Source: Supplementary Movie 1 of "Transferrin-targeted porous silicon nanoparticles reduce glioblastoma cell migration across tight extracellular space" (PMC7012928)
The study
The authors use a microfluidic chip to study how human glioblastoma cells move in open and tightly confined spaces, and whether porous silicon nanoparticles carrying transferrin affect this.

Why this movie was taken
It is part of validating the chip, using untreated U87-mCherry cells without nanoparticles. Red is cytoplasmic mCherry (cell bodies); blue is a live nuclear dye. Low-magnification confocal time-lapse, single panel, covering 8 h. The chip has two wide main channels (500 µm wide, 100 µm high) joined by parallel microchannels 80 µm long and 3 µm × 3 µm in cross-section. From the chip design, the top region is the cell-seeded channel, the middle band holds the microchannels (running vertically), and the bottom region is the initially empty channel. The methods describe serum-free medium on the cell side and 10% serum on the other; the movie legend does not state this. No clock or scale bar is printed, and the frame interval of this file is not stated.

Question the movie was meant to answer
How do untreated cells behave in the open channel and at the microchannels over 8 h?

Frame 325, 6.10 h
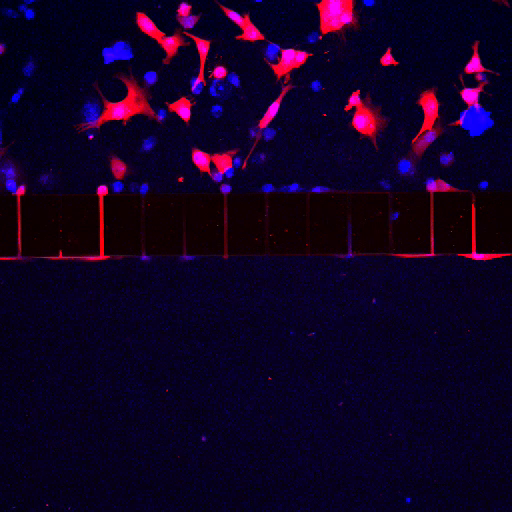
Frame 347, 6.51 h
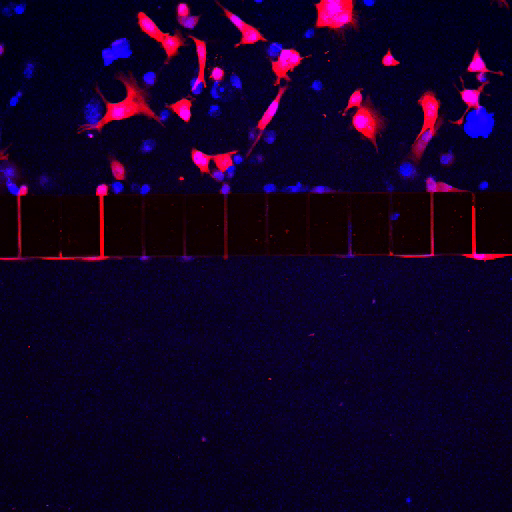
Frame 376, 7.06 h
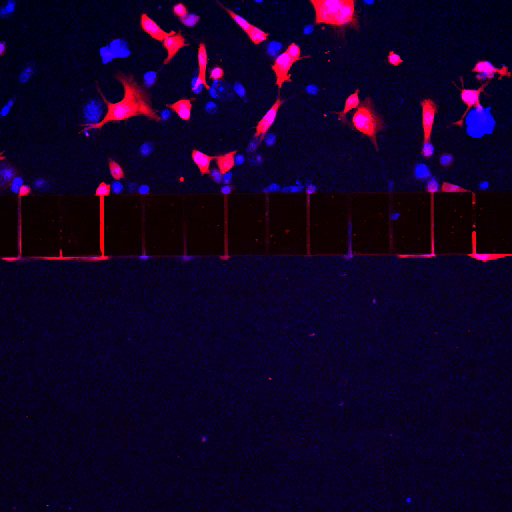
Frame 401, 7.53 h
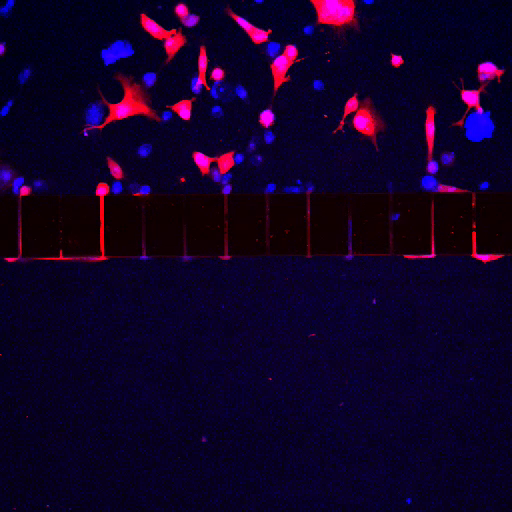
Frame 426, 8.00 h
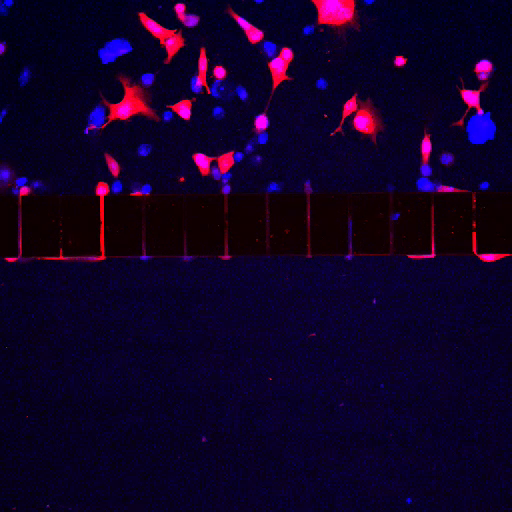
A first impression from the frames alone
A long mCherry cell and two nuclei line up in single file and converge on one microchannel mouth late in the movie. For about 6 h the long cell, the weakly expressing cell beside it and a separate nucleus lie at different angles and move slowly. Between about 6.5 and 8.00 h all three form a column pointing at one mouth and move toward it, tens of micrometres each by eye. This exceeds the typical net displacement elsewhere in the seeded channel. It looks like streaming or follow-the-leader migration into a mouth that is already occupied. A cue from the cell in the channel, a deposited track, mechanical pulling or serum diffusing through that channel could each explain it. It also qualifies the general picture of reshaping without travel.

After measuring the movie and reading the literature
Three tumour cells line up at one channel
Once in the film, at one of five mouths occupied at the time, three neighbouring brain-tumour cells straighten into a line and move 33–51 µm toward a narrow channel while the rearmost cell shrinks; whether they are being pulled, contracting or crawling is untested.

The cause cannot be tested here: no contact, adhesion or force label, and no movie without a gradient. What can be checked is the movement, and it is real. It happened once, at 1 of 5 mouths occupied at the time.

Three neighbouring cells straighten into a file and move onto a channel mouth. The file contains only 18 distinct images, so the event is five steps, 1.7–2.4 h. After drift correction, the long cell moves 51 µm, the weakly red cell 43 and the blue-only nucleus 33. They rank first to third: 54 other tracks have median 6.9 and maximum 22.5 µm. Only the long cell was nearly still before; the others had moved 30 and 18 µm. A bystander nucleus moves 0.4 µm, which rules out drift or flow carrying the group. Near-wall tracks approach mouths by just 2.1 ± 1.2 µm, so occupancy or serum alone is not enough.

The long and weak cells overlap from the start. The group aligns first, then approach to the mouth begins in the front nucleus, the middle cell and the rear cell in turn. The long cell's rear comes in ~53 µm, its area drops ~70%, and the weak cell rounds. I therefore favour, at about 45%, a contact-linked group drawn in as rear adhesions release, over three independent crawlers. That is inference.

Several results go against it. The front cell has no visible cytoplasm and does not meet the mouth nucleus until about t15, after the movement began. The weak cell shifted sideways before the front one moved. The occupant clears the channel top mainly at t15–17, and of three occupants that did so only one has a column. In the last step the file slides off the mouth axis. Early in the film, 2 of 3 tracks near the x=100 mouth approached it by 22 and 28 µm (links unchecked), so approach to a mouth may not be unique to this event. Red area falls across the field, so stress rounding may contribute.

Movie 2 lasts 18 min and shows only a standing queue. The source describes tail retraction cell by cell; Figs 3–7 and the supplement text do not report neighbours converging. Contact-linked glioma and tumour-cell movement is known. What remains new is one uncontrolled instance at a 3 µm mouth. It would need repeats, contact labelling and a cut between cells.

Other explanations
(1) Active follow-the-leader migration on contact or a track, about 25%. FOR: elongated cells, common target, possible earlier approach of 2 of 3 tracks to mouth x=100. AGAINST: no spreading front resolved; bodies shrink and round while moving; 4 of 5 occupied mouths show no column.
(2) Serum chemotaxis, about 10% as sole cause. FOR: gradient stated to last 7–8 h; slight wallward bias 2.05 ± 0.88 µm. AGAINST: near-wall tracks approach by only 2.1 ± 1.2 µm, bystander 0.4 µm, late onset.
(3) Detachment or stress rounding, about 17%. FOR: field red area falls throughout, other cells round, the channel cell at x=472 breaks into beads. AGAINST: 16 of 18 red objects keep 0.60 or more of their area. It may supply the rear release.
(4) Drift, focus or flow, about 3%. Drift ≤1.9 px per axis, bystander still. A clump vanishes near x=265 and a similar one appears near x=475 between t11 and t12 (a check picture), so handling or sideways flow is possible one interval earlier, along the channel rather than toward the mouth.
(5) Chance selection: one event chosen after looking, so no valid p value.

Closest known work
Nearest opened: PMC10937189 (passages): paediatric glioma cells migrate collectively with filamentous N-cadherin contacts. Same: glioma, contact-linked movement. Differs: spheroids, no channel mouth, no collapse of a file.
PMC5862898 (opened, passages): 4T1 breast cells in loose clusters with E-cadherin tethers restricting departure. Differs: cell type, open culture.
PMC13117676 (opened, passages): single-cell trains in branching channels, at most weak attraction in MDCK, repulsion in MS-1. Differs: cells already inside channels.
PMC7012928 (source, opened in part): same film, single-cell tail retraction only.
PMC3367809 and PMC12410839 (abstract only): chain-migration model; dissociation from strands in microchannels.
Left as new: one instance of three cells filing onto an occupied 3 µm mouth. Nine title-and-abstract searches found no report of that, which is weak evidence of absence.

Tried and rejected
Automatic linking swapped identities in the column; replaced by hand-seeded tracks. Drift or flow rejected by registration and the still bystander. General convergence on mouths tested, little found. Occupancy as sufficient cue rejected (1 of 5). Occupant withdrawal as sole trigger not supported (1 of 3, and mostly after onset). A clean front-to-back order holds for approach to the mouth but not for all motion. Mouth nucleus cannot be followed at t16–17 (overlap), so its entry into the channel is not claimed. Not run: visual check of the early tracks near x=100.

